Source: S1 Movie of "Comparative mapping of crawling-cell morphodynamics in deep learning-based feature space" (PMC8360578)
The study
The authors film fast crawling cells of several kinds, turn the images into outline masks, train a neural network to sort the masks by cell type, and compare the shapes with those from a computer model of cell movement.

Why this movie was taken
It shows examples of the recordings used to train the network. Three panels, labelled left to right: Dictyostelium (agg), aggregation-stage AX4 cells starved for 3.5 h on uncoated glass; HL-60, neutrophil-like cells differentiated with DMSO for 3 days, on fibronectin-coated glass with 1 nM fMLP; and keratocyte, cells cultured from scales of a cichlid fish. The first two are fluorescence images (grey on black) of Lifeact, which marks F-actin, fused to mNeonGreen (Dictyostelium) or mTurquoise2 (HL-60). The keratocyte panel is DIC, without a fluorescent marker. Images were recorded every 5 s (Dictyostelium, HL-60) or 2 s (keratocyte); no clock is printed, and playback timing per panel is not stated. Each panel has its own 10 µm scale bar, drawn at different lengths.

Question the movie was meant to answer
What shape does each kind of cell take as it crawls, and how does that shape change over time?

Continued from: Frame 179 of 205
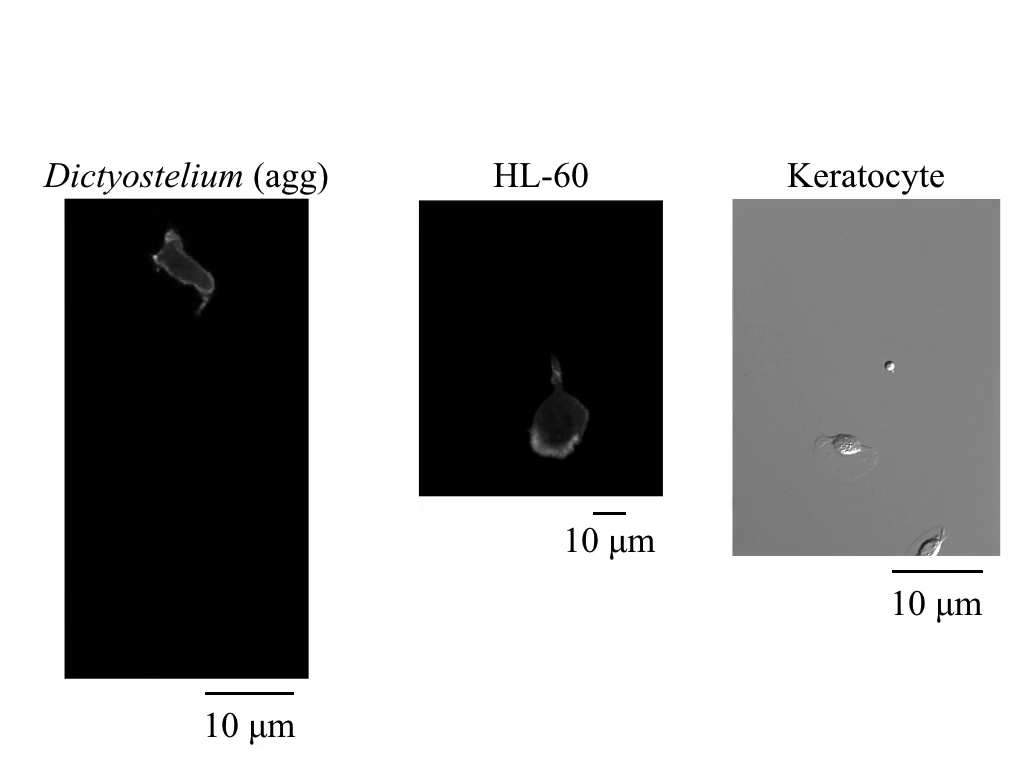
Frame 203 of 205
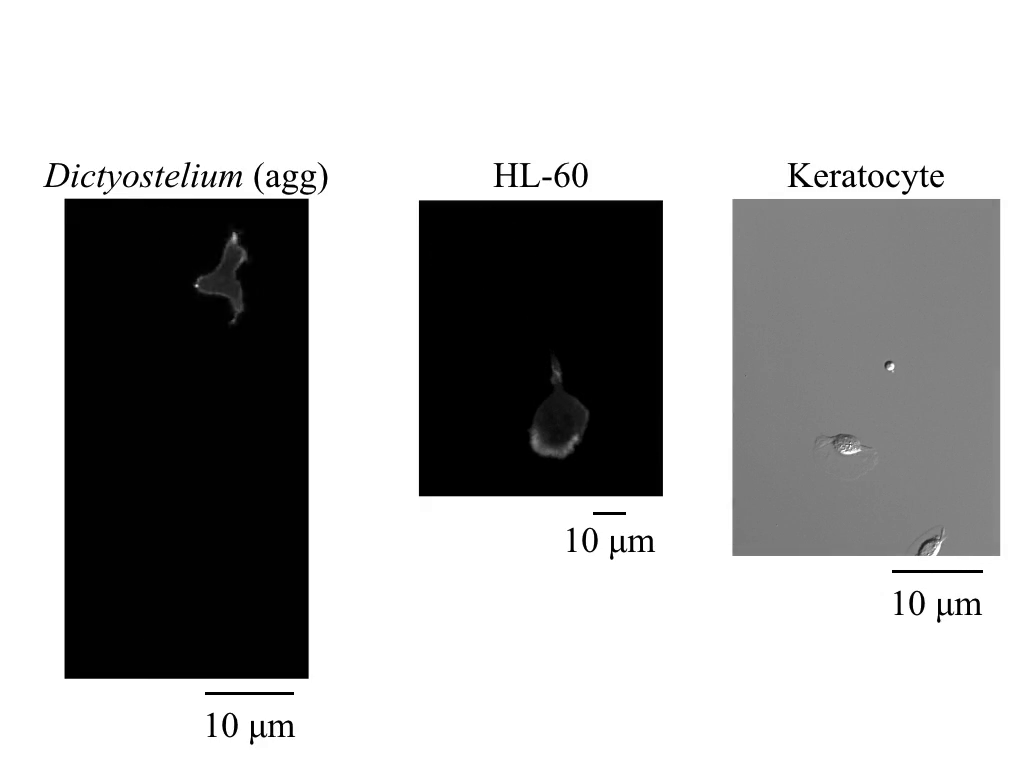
The Dictyostelium cell regains net travel by redirecting its front twice. The bump at its old end first lengthens the column while a small flank spike comes and goes, and the opposite end advances about 2 µm into the place of the thin strand before withdrawing. This supports reading the strand as a protrusion, though it never becomes a lasting front. A bright-tipped arm then grows sideways from the body, thickening as both ends of the column are drawn in, so the cell swings crosswise. This arm loses its lead too: F-actin-rich projections emerge from opposite flanks and extend into arms spanning about 10 µm, leaving a three-pronged cell with a bright-pointed rear. That bright point appears beside the column early on and stays nearly fixed while the body moves about 5 µm past it, suggesting an attachment. Cytoplasm from the shortened column probably fills both arms, and their simultaneous growth suggests that inhibition between rival fronts is incomplete.

The HL-60 and keratocyte images both remain held, so neither cell's behaviour can be read here.

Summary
All three cells probably crawl by assembling actin at a front, gripping the surface and retracting the rear. They differ in how many fronts form and how long each lasts. Times are frame numbers, because no clock is printed.

The Dictyostelium cell lets fronts compete. It stalls as an arch (12), starts travelling (21), then turns by splitting and pruning pseudopods (47–80). It carries one turn through (80–87), then builds a new front at its trailing end and withdraws the old one (88–93). It is still three-pronged at 203, about 35 µm from its start by its printed bar.

The HL-60 cell keeps one broad, F-actin-rich lamellipodium that can relocate. It draws out a brief tail (24–28), repolarises by 47, widens (56), splits (72), and forms a brighter tail (80) that it loses between 90 and 91. It reverses by 107, heads back, and draws out another tail (133–140) before its image is held from 140.

The keratocyte keeps one thin, wide lamella and glides roughly perpendicular to its long axis, which turns gradually by about 25°. It moves about two body widths relative to the nearest debris before its panel is held from about 159.

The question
The movie answers this partly. It shows clear contrasts, but only one main cell of each type.

- Dictyostelium: an elongated or branched cell with narrow fronts, cycling between column, L, T and three-pronged shapes (62, 80, 94, 203).
- HL-60: a rounded to oval cell with a broad, ragged front and smooth rear, sometimes wide (56, 132), lobed (72, 125) or tailed (80, 138).
- Keratocyte: a crosswise body with a wide lamella, two-lobed or one arc, changing least (1, 94, 125, 158). The outline in a companion movie, apparently of the same cell, shows its width still swinging between about 31 and 43 µm.

Scale needs care. The keratocyte's printed bar makes it about 9 µm wide, but the companion movie's bar makes it about 40 µm, so that scale is used here; its displacement is then about 70 µm relative to the debris. The Dictyostelium cell covers only 28 µm² by its bar, against 82 µm² for a cell of the same kind in another companion movie, so its distances may be underestimated too. Rates cannot be compared, because recording intervals differ and playback timing is unstated. Differences in surface and stimulus also prevent attributing shape to cell type alone.

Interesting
1. The HL-60 front collapses to a weakly polarised cortex before a new front forms on the former rear (95–107). This could mean that a dominant front suppresses rivals; in neutrophils, protrusion raises membrane tension, which inhibits actin assembly elsewhere (PMC4900667), and Rac also inhibits itself locally at the front (PMC10553818). The sequence is clear, the mechanism here a guess. Test: image Rac and myosin reporters, and switch Rac off locally with light.

2. The HL-60 cell loses one tail abruptly (90–91). Later a knob slides along with the rear (127–130), and then a rear point stops following and stretches into a Lifeact-bright tail (133–140). Rear adhesion may limit retraction, and may vary in grip; in mouse neutrophils, rear retraction needs RhoA-driven myosin contraction (PMC3808352). I am moderately sure of attachment, less of why Lifeact brightens. Test: image contacts by TIRF or interference reflection, vary fibronectin density, and inhibit myosin II or its activator ROCK.

3. In Dictyostelium, a later projection sometimes displaces an established one (72, 93, 138–153), although new arms also fail (143–150). In other Dictyostelium cells, a growing pseudopod suppresses new ones, and about 40% of pseudopods in starved cells are lost (PMC2668753). Fronts may have a limited lifetime, after which rivals escape inhibition. Confidence is low from one cell. Test: track pseudopod age and fate in many cells with Ras or PIP3 reporters, with and without a cAMP gradient.

